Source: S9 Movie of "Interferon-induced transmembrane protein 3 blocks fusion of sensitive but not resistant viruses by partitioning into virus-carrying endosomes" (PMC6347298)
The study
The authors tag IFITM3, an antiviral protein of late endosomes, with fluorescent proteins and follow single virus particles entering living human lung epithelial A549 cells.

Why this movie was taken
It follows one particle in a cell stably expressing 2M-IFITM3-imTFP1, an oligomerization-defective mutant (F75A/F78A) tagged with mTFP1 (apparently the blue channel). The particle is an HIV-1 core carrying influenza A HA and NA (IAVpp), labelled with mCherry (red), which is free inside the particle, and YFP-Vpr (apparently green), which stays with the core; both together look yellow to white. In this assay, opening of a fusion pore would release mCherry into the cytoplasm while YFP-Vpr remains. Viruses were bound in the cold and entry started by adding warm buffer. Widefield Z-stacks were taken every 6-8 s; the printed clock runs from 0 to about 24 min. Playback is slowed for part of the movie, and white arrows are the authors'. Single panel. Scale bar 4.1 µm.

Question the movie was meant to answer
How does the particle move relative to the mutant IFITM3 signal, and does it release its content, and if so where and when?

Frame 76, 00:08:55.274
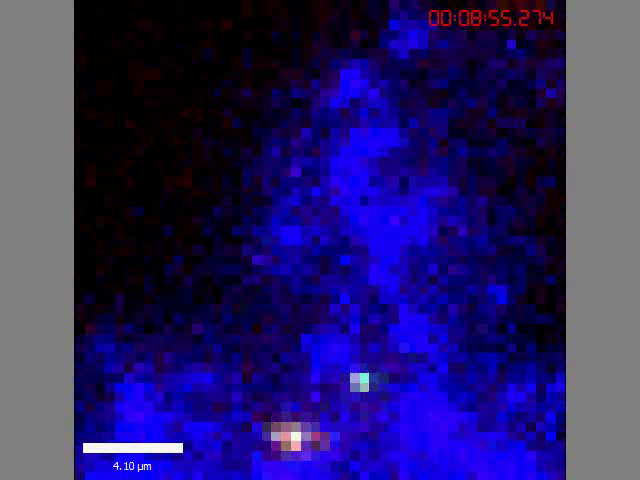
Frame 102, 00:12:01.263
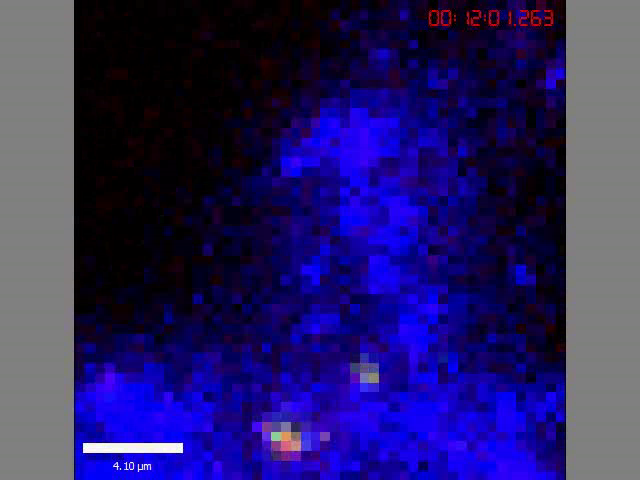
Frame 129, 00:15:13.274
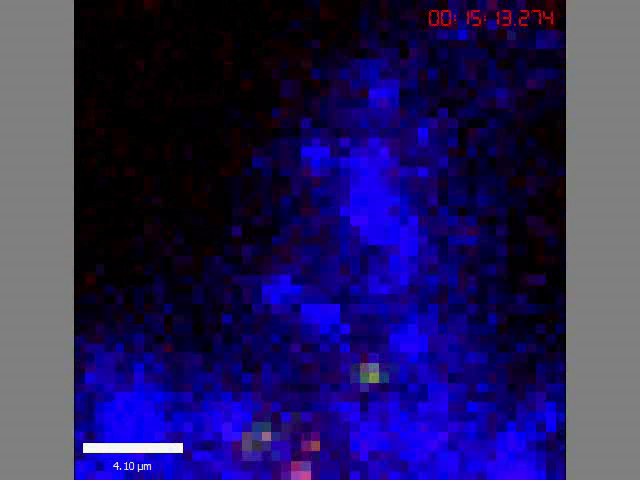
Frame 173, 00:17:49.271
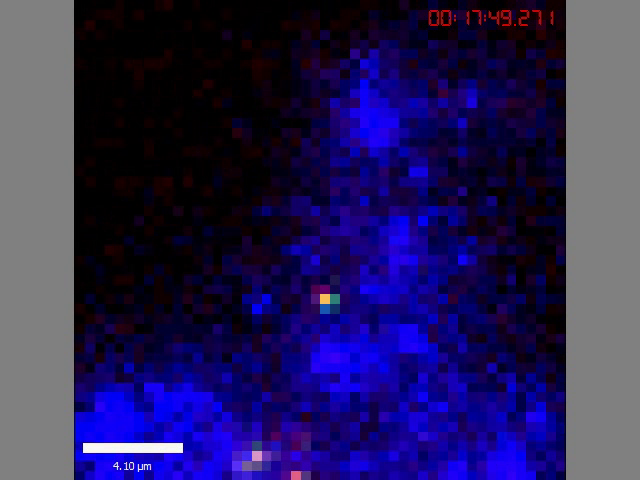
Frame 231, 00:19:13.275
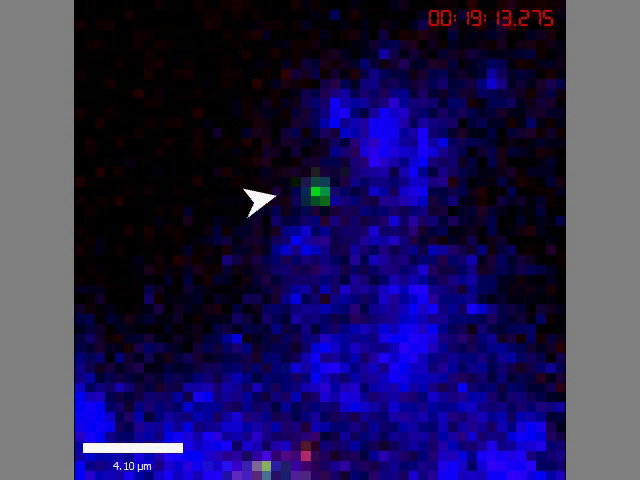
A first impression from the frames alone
The carrier rests for about 12 min, switches to fast two-way transport, then stops, and content is released within seconds of the stop. Seen: the marked object barely moves from about 4.5 min to 16 min 25 s. It then hops, runs back and forth from 17 min 13 s, and stops by 18 min 37 s with mCherry still present. mCherry is at background by 18 min 43 s, with the YFP-Vpr core almost in place. Inference: the switch in motility may mark a change of compartment, such as motor recruitment, endosome maturation or fusion with another endosome, that makes the carrier competent for HA-driven fusion. Halting may itself reflect docking with another compartment. The timing could also be chance, since this is one event.

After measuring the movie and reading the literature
Virus runs, pauses, empties, then runs again
One virus particle sat almost still for about 12 minutes, ran back and forth for about a minute and a half, stopped and emptied its red content within about 6 seconds, then moved again a minute later; four other particles in the same paper emptied without such a run just before.

No test available in these movies can show that stopping, or the preceding run, causes content release; there is no pH, Rab or microtubule marker and no block of transport. The comparisons that could be made do not support a link: 0 of 4 other release events follow a run and stop, and 1 of 11 run-to-slow steps in S9, S4 and S5 coincided with release.

The motion itself is real, in one particle. From 4:30 to 16:25 it took steps of median 0.08 um. It hopped 1.8 um, then from 17:13 to 18:31 covered 20 um of path for 7.6 um of displacement, at a median of 0.23 um/s with reversals. Its last long step ended at 18:37. Red was 57 units there and 4 at 18:43, while the core marker held at 109 and 108. Neighbours kept their place and red signal.

Three details weaken the first reader's account. The arrival frame is also the last red frame, so which came first is unknown at 6 s sampling. The stop lasted only about a minute: from 19:49 the core again moved 1.2-1.6 um per 6 s. And an earlier one-step stop at 17:43 brought no release.

One measurement favours a docking reading. Blue signal at the particle reached its highest excess of the whole track at 18:31. But it was gone at 18:37, before the particle had settled, and the authors' trace shows no matching peak. Chance overlap is likelier, as the authors argue for S7.

In S4, S6 and S7 the last 15 steps before release have medians of 0.13-0.16 um and maxima below 0.5 um. S8 settled about 8.5 minutes earlier, judged by eye because tracking there was poor. In S9 overall, 87% of pre-release steps were slow, so release during slow motion is unremarkable; within the run only 7% were, which makes this single timing suggestive.

The paper plots this particle's intensities and shows four positions in Fig 4D-E, without describing its rest, run or stop in the passages I read. An earlier study already reports pseudoviruses releasing content after anything from no displacement to fast movement (PMC3024281). What remains is one further example, with the core moving again afterwards. Aligning many annotated tracks to mCherry loss, at faster sampling, would settle it.

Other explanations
1. The run marks a change of compartment that allows HA fusion (about 15%). For: run onset is about 90 s before release. Against: 0 of 4 other releases have a run in the measured or inspected window. Untested: no pH or Rab marker.
2. Docking with another compartment stops the carrier and triggers release (about 6%). For: the one-frame blue peak at 18:31 is the largest in the track. Against: it comes before the carrier's last 1.65 um step and is gone at 18:37; the authors' trace has no matching peak then. S7/S3 Fig has transient blue overlap near release that the authors place in a different plane. Chance overlap in projection is the simpler reading.
3. Release causes the stop, or the core is left behind (about 7%). For: arrest and release share one interval. Against: the core runs again at up to 0.27 um/s.
4. Stage drift, red dropout, arrow capture or particle swap (about 2%). Against: a check controls.

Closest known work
Nearest, opened: PMC3024281. Single ASLV-Env pseudoviruses "exhibited diverse movement patterns prior to fusion, ranging from little or no displacement to fast and often directional movement"; one moved quickly and released its content near the nucleus. Same: content release, with and without prior fast movement. Differs: other envelope and cells; passages read give no stop-to-release timing. Left as new: only one HA-particle example in which arrest and release share a 6 s interval and the core later moves again.
PMC4065388 (opened): retrovirus fusion site set by endosome maturation against fusion kinetics; passages read do not address pausing.
PMC3974867 (opened): earlier IFITM3/IAV content-release study; no motility result in the passages found.
PMC12302527 (opened): only references matched.
Lead only: the 2003 PNAS influenza tracking study, recalled as slow, fast, then bidirectional movement before fusion; could not be opened.

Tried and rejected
First S9 tracker locked onto the arrows; redone with masks. Drift, red dropout, bleaching and repeated frames were tested and rejected. First S5 tracking locked onto the grey border and was discarded; the second sits on the particle from about frame 251 but not at frames 1 and 101, so its four earlier run-to-slow steps were not counted. S8: tracker loses the carrier before frame 289 and jitters near a second particle by up to 0.9 um per step even when the carrier looks settled, so S8 rests on the frames seen. S4 also has steps up to 1.42 um and S7 was tracked for only 83 points. My first report missed the blue peak at 18:31, which was already in a check. The green object after 21:49 was not linked to this particle.

